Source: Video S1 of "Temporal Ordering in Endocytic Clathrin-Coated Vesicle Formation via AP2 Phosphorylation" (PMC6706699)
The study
The authors study clathrin-mediated endocytosis in cultured human retinal pigment epithelial cells (hTERT-RPE-1). They ask what phosphorylation of the clathrin adaptor AP2, on Thr156 of its μ2 subunit, does during the formation of clathrin-coated pits, and examine the endocytic protein NECAP.

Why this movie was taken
To follow NECAP1 and clathrin together in living cells, with and without LP-935509 (LP), an inhibitor of the NAK-family kinases that phosphorylate μ2. Two-colour TIRF microscopy of the basal cell surface. Green: EGFP-CLCa (clathrin light chain, labelled CLCegfp), marking clathrin-coated structures. Red: NECAP1-mRuby2. Top row: control cells, 0.1% DMSO. Bottom row: 10 µM LP, 3 h. In each row, left to right: clathrin, NECAP1, overlay. The two rows show different fields of different size. Recorded at 0.5 frame/s, 300 frames, 10 min in total, played 60x faster. Scale bars 5 µm. No running clock is printed.

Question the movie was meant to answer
How does NECAP1 behave relative to clathrin-coated structures over time, and does the kinase inhibitor make any difference?

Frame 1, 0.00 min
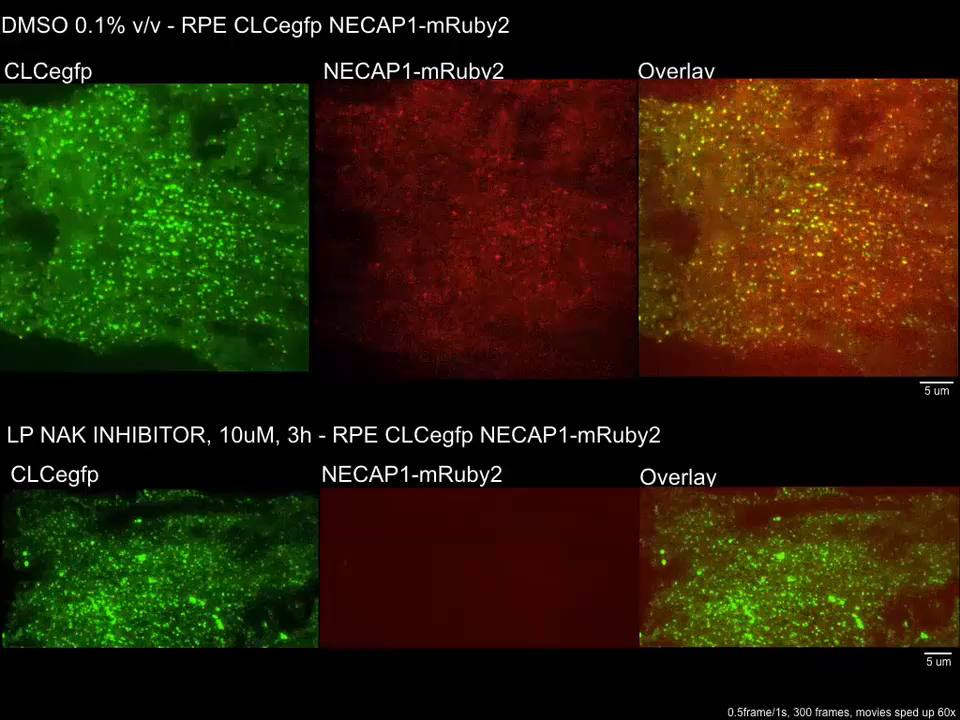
At the basal membrane of these RPE cells, AP2 binds PIP2 and cargo and recruits clathrin. The resulting pits grow, curve and are cut off by dynamin, typically within about a minute or two, while many others abort early. NAK-family kinases such as AAK1 and GAK phosphorylate AP2's μ2 subunit on Thr156. In pulldowns with purified proteins, NECAPs bound phosphorylated or open AP2 but hardly bound a T156A mutant (PMC5785209). The experiment therefore asks whether NECAP1's presence at coats depends on that kinase activity.

The control cell has coats at many stages of assembly, seen as numerous, mostly separate clathrin spots. NECAP1 forms fainter puncta above a diffuse haze, probably its cytosolic pool, and in its own channel its signal is raised at clathrin spots compared with the membrane beside them. NECAP1 therefore seems to be enriched at coats, though one frame cannot show when it arrives. The overlay is a poorer guide, because its clathrin spots take on a mixed tint even in the LP row.

The LP-treated cell, already inhibited for three hours, still assembles abundant clathrin coats, so kinase inhibition has not abolished coat formation. Its coats look more uneven, with many small spots among larger, brighter patches that could be clustered or stalled structures, although this row is also shown about a fifth smaller. NECAP1 shows no discernible puncta at its coats. This suggests that NECAP1 recruitment needs NAK activity, although low expression in this cell or different display scaling could contribute.

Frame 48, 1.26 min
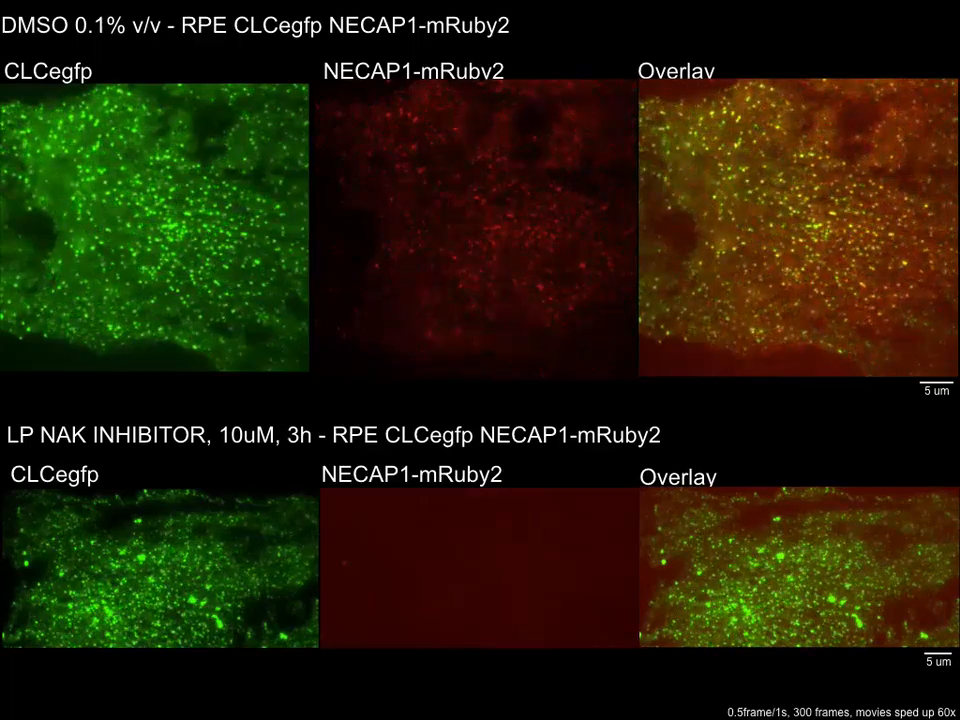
The control cell is turning its coats over. In about two minutes of recording (the film skips some of the 2-second acquisitions, so more time passes than the label shows), much of the fine pattern of clathrin spots has been replaced while overall density stays the same, as expected if pits that are internalised or abort are balanced by new ones. NECAP1's puncta are also rearranged and still sit preferentially on clathrin, so NECAP1 probably joins and leaves along with individual coats rather than marking fixed membrane sites. Its puncta now stand out more clearly because the haze between them has dimmed smoothly to a little over half. Clathrin hardly dims over the same time, so mRuby2 bleaching is the likely cause and not fresh recruitment to coats. These widely spaced views cannot show whether NECAP1 arrives with clathrin or later.

In the LP-treated cell, the largest clathrin patches keep their positions and shapes throughout, which supports long-lived plaques or clusters, though control cells can form these too. NECAP1 remains absent from coats, so its absence at the start was not a momentary gap between recruitment events. Its channel there does not dim at all, unlike the control's haze, so what it shows is mostly a display offset and not bleachable NECAP1-mRuby2.

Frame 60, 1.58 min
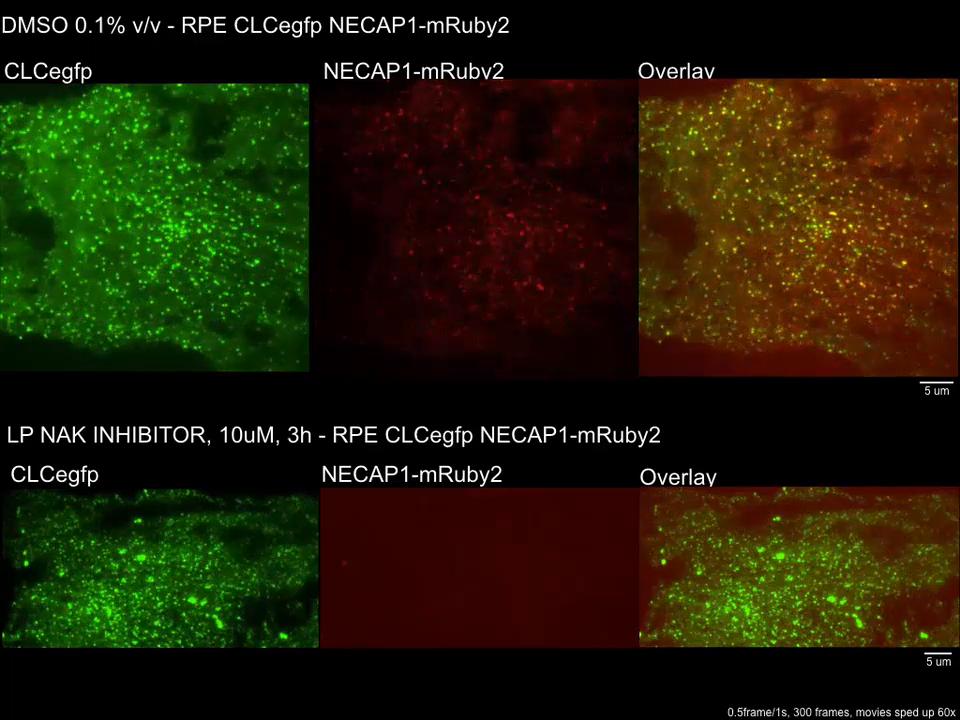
In the control cell, coats change only in part over these 32 seconds or so of recording, which fits pits that take tens of seconds or longer to mature: most clathrin spots can be matched from start to end, and only some have brightened, faded or been replaced. NECAP1 remains concentrated at these coats, but its brightest puncta are not all the same ones as before, and neighbouring clathrin spots carry visibly different amounts of it. NECAP1 content may therefore vary with a coat's stage, or NECAP1 may exchange while the coat persists. The NECAP1 signal is dim and some of its changes come in compression steps, so I would not read an arrival order for single coats from it.

The LP-treated cell keeps its large clathrin patches in place, and NECAP1 still fails to gather at its coats. The one speck in its NECAP1 channel lies on a fixed, very bright clathrin spot beside the cell margin. Equally bright clathrin patches elsewhere carry nothing, so it is not channel bleed-through. A fixed autofluorescent particle is likelier than recruitment, though one NECAP1-bearing aggregate cannot be ruled out. The contrast still fits NAK-dependent recruitment, with expression level remaining an alternative.

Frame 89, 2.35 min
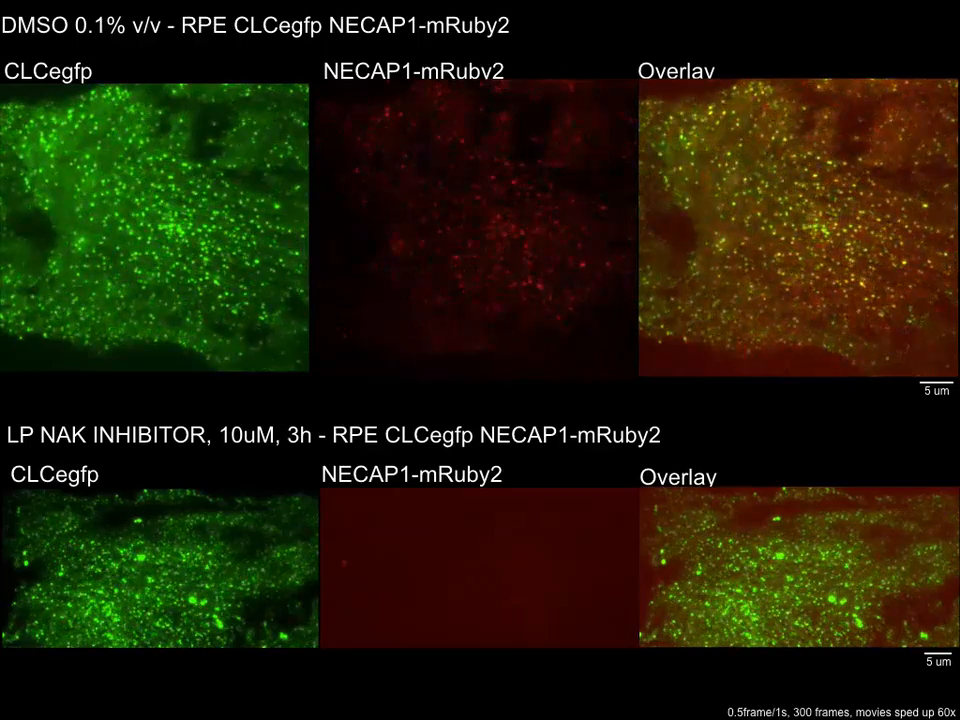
The control cell keeps replacing its coats one by one rather than in a wave. Across about 77 seconds of recording some clathrin spots fade and others appear, while many persist and overall density holds, as expected if individual pits start and finish independently. A small group of coats also begins to assemble beside the dark notch, where a diffuse clathrin glow gains distinct bright spots in the last third of the interval. NECAP1's bright puncta are redistributed but still favour clathrin, so its enrichment at coats is maintained through this turnover. That fits repeated recruitment to new or maturing coats, probably through AP2, but fades alone cannot separate internalised pits from aborted ones.

In the LP-treated cell, the largest clathrin patches stay put while some of the smaller spots between them change, so coat dynamics have not stopped altogether. NECAP1 still does not gather at either kind of coat. Its channel also shows no clear cell-shaped haze, which unrecruited cytosolic NECAP1 might be expected to give, so low expression or display scaling remains a real alternative to lost recruitment.

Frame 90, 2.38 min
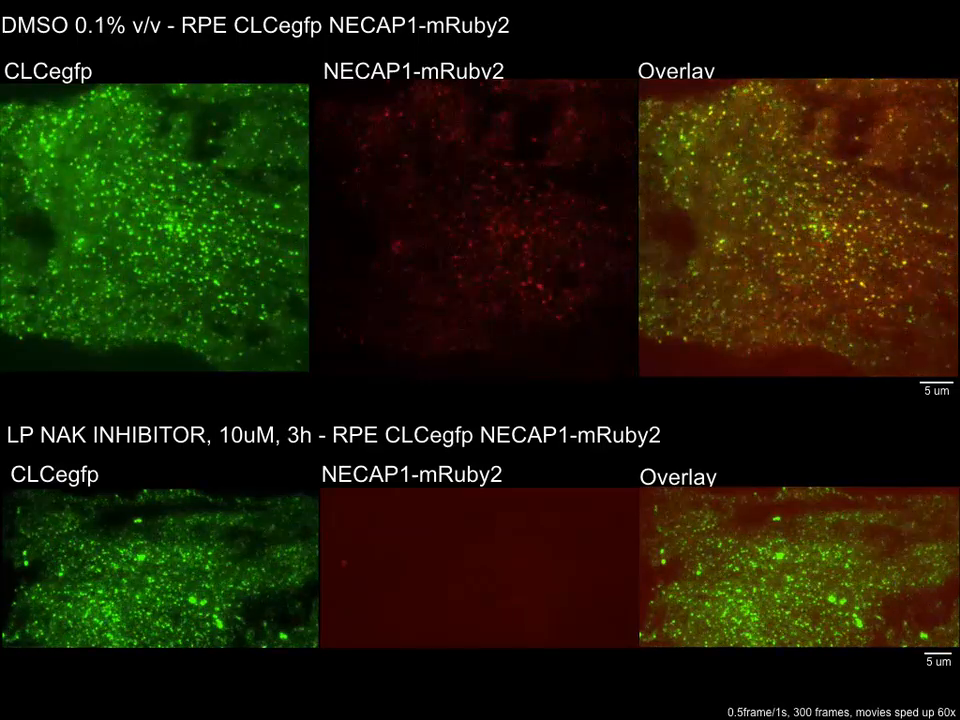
Over these two seconds, about one acquisition interval, the coats in both cells barely change, as expected when even a short-lived pit takes tens of seconds to assemble and leave. Nearly every clathrin spot in the control cell can be matched between the two moments. NECAP1's puncta look weaker and less crisp across the whole cell at once, while the clathrin beneath them holds steady. Coats lose their proteins individually, so a simultaneous drop is more likely a video-compression step than NECAP1 leaving. The brighter NECAP1 puncta near the cell centre mostly remain, still on clathrin.

This tempers my earlier suggestion that shifting NECAP1 brightness might reflect coat stage or exchange, since changes of that size can arise within a single step.

In the LP-treated cell, the clathrin patches and smaller spots keep their places and NECAP1 stays undetectable at coats, which adds nothing new on lost recruitment versus low expression.

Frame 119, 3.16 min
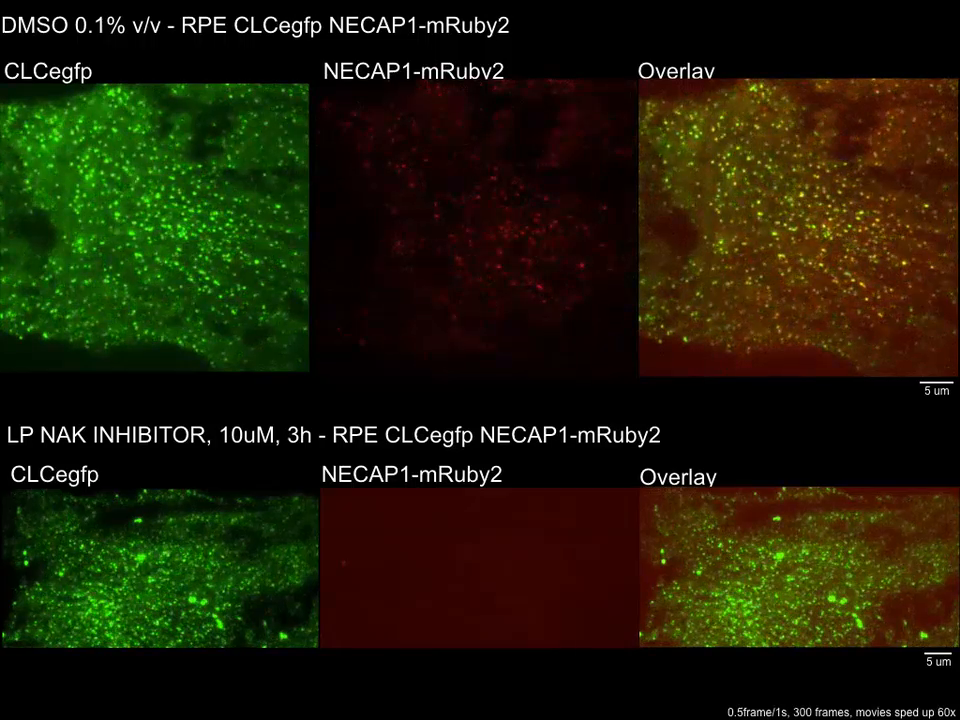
The control cell continues its coat turnover one pit at a time. Over about 80 seconds of recording many clathrin spots persist while others fade or appear, and the bright group near the cell centre loses intensity as its members change. NECAP1 stays concentrated on clathrin through this exchange. Its weaker puncta toward the cell edge have become harder to see while clathrin there remains plentiful, as expected from the steady bleaching of its signal, so this is not evidence of NECAP1 leaving.

The small group of coats beside the dark notch strengthens somewhat, holds its position and carries NECAP1. It could be a long-lived clathrin assembly or a hotspot where pits form repeatedly. On the lower flank of the central region, one elongated clathrin structure also stays put with a bright NECAP1 punctum on it throughout. Persistence of a coat therefore does not by itself exclude NECAP1 in this cell.

That sharpens the contrast with the LP-treated cell, whose large clathrin patches remain fixed without detectable NECAP1, while some smaller spots around them change. Loss of phospho-μ2-dependent binding is the probable explanation, although the missing cytosolic haze still leaves low expression or display scaling possible.

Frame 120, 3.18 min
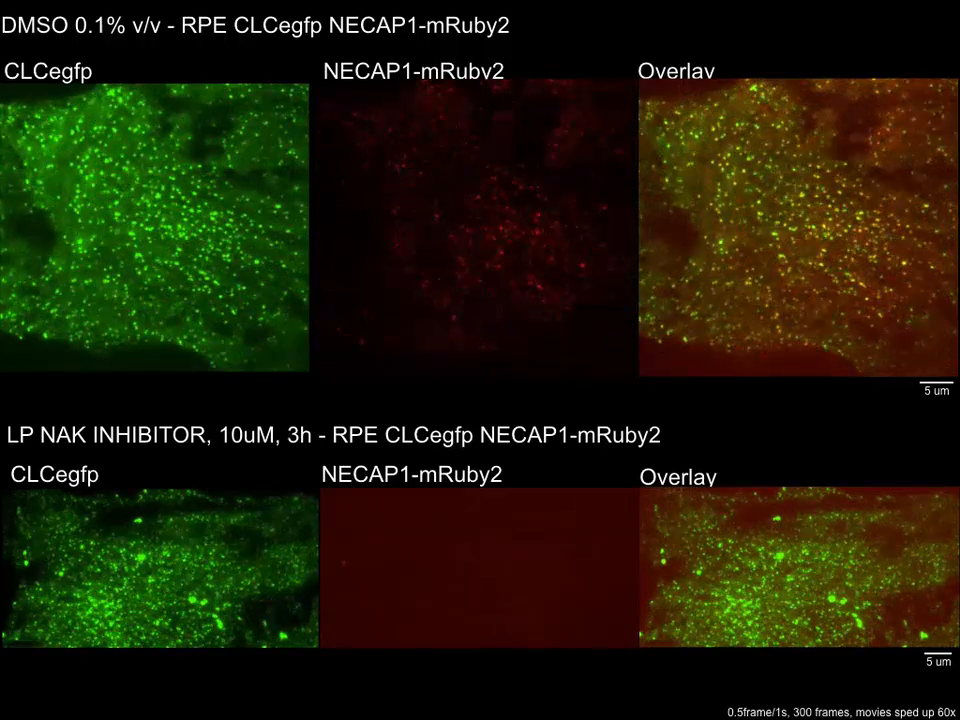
The coats in both cells are essentially unchanged over these two to three seconds, since the interval is only a small fraction of a pit's typical lifetime. In the control cell, clathrin spots can be matched almost one for one, including the small cluster beside the dark notch. NECAP1 stays on the same coats near the cell centre. Its puncta shift slightly in sharpness and the overlay's spots change tint across the whole cell at once, which is a compression refresh rather than synchronous recruitment.

The overlay also carries a raised NECAP1-channel background beyond the cell edge, and its clathrin spots look mixed even in the LP row, where NECAP1's own channel is blank. A mixed tint is therefore no evidence of NECAP1 by itself, and co-occupancy is safest where a distinct NECAP1 punctum is also visible.

In the LP-treated cell, clathrin patches and smaller spots hold their places and NECAP1 still does not gather at them, leaving the choice between lost recruitment and low expression open.

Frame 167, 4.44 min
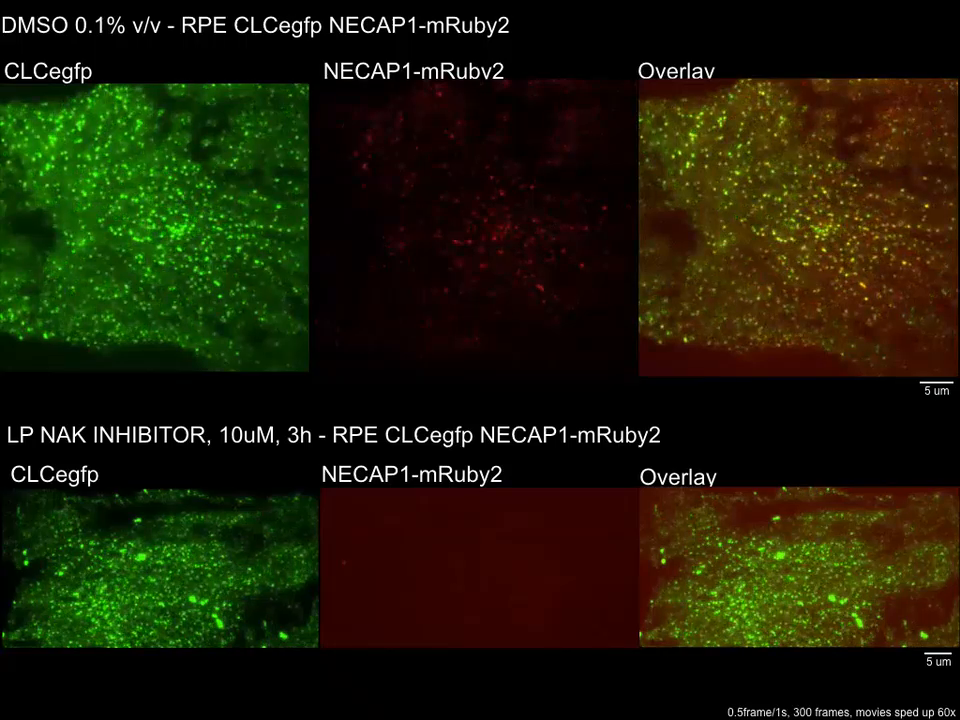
The control cell has concentrated new clathrin assembly near its centre while turning over coats elsewhere. Over about two minutes of recording, the central group tightens and brightens gradually, mostly in the second half, as individual spots come and go around it. This local build-up could be a hotspot where several pits form close together, or coats merging into a larger assembly; the spots are too crowded to tell. The group beside the dark notch meanwhile disperses around 3.7 to 4.0 min and forms again at the same place, which favours repeated initiation there over one lasting lattice. NECAP1 puncta crowd the central region by the end, so NECAP1 accompanies the newly concentrated coats as well as longer-standing ones, among them the fixed elongated structure on the lower flank. Whether it follows clathrin with a delay at a single coat cannot be read from its dim, step-prone signal.

In the LP-treated cell, the largest patches stay fixed, while a dense group of bright smaller spots near the lower edge of the field thins out modestly. Smaller coats therefore still remodel under kinase inhibition, which strengthens the earlier view that dynamics are not fully arrested. NECAP1 gathers at neither population, still fitting a requirement for phospho-μ2, with low expression not excluded.

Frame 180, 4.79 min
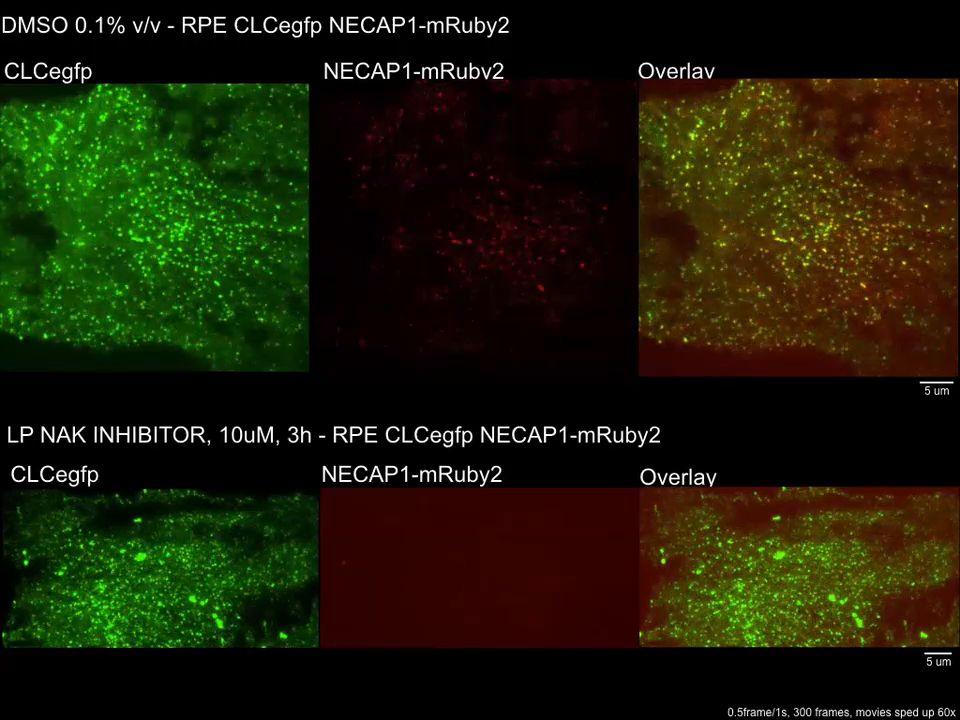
The control cell's central coat cluster loosens slightly at its core. Over about 35 seconds of recording, the tightest group becomes a little dimmer and resolves into more separate clathrin spots, while the wider central zone keeps about the same amount of clathrin and most coats elsewhere can still be matched. This is a small rearrangement within a zone that stays crowded, and it suits neighbouring pits with separate fates better than one large merged assembly. Its members could be internalising, aborting or drifting apart slightly, and the loss of clathrin alone cannot tell these apart.

NECAP1 remains concentrated on coats in this region, and a few of its brightest puncta persist on the side away from the dark notch, over clathrin that also persists. NECAP1 can therefore stay at one coat site for at least half a minute, rather than visiting only for a moment, although its finer brightness changes remain unreliable.

In the LP-treated cell, the large clathrin patches hold their positions and the smaller spots change only modestly. NECAP1 still does not gather at either, so nothing new separates lost recruitment from low expression.

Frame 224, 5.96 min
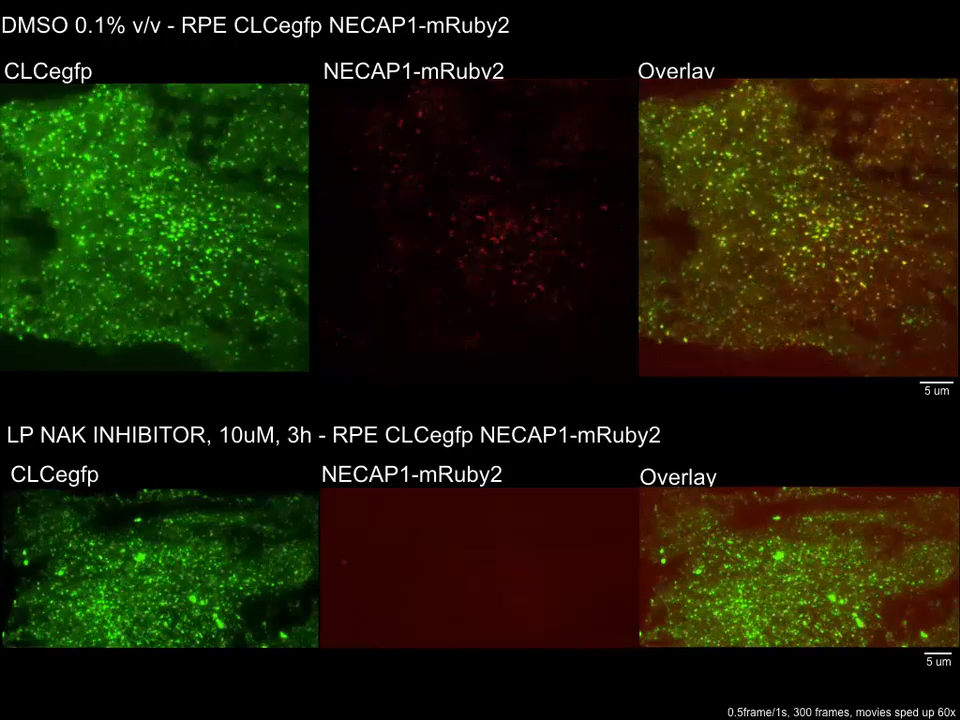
The control cell continues to gather coats near its centre. Over about two minutes of recording the central zone, which had loosened only slightly, brightens further with different member spots, while clathrin thins on the side away from the dark notch. The gathering has been mostly gradual, so a zone where pits repeatedly start close together, perhaps because cargo, PIP2 or adhesion favours assembly there, fits the exchange of members better than one stable lattice. The group beside the notch also fades and forms again at the same place, as it did earlier.

NECAP1 follows this redistribution: its puncta concentrate on the brighter central coats. A bright one on the thinning side weakens in the last third although the clathrin at its site remains, so NECAP1 may leave a coat that keeps its clathrin, or its bleached signal may simply be failing to survive compression. The elongated structure on the lower flank keeps both proteins. I cannot tell one long-lived coat from successive coats at such a site.

In the LP-treated cell, the large clathrin patches persist while smaller spots around them rearrange. Even these changing coats gain no detectable NECAP1, so the absence is not limited to static plaques; low expression remains possible.

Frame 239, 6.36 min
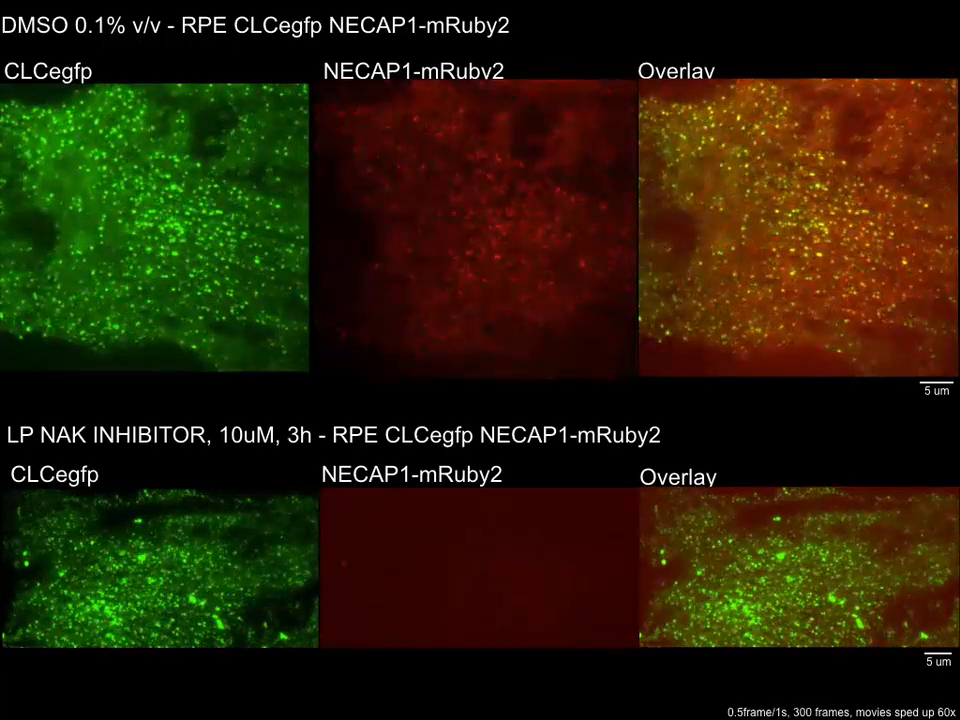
Neither cell did what this step seems to show: the recording ended with the previous frame and the film has gone back to its beginning. Both clathrin channels jump at 5.99 min to the spot pattern of 0.00 min, and the present frame matches about 0.6 min into the recording. The control's central cluster has therefore not loosened from its last state, and the broad NECAP1 haze has not surged.

What the return does clarify is the haze. It is bright again because the starting frames were taken before bleaching, so its loss over the first pass was a real, exponential fading of NECAP1-mRuby2 signal, probably from a diffuse pool in and near the TIRF field. The nearly black NECAP1 background late in the recording understated that pool, and fading of weak puncta near the edge says little about recruitment.

The LP-treated cell is replayed too. Its large clathrin patches were fixed from start to end, and NECAP1 shows neither puncta nor a clear cell outline, so lost recruitment still cannot be separated from low expression or display scaling.

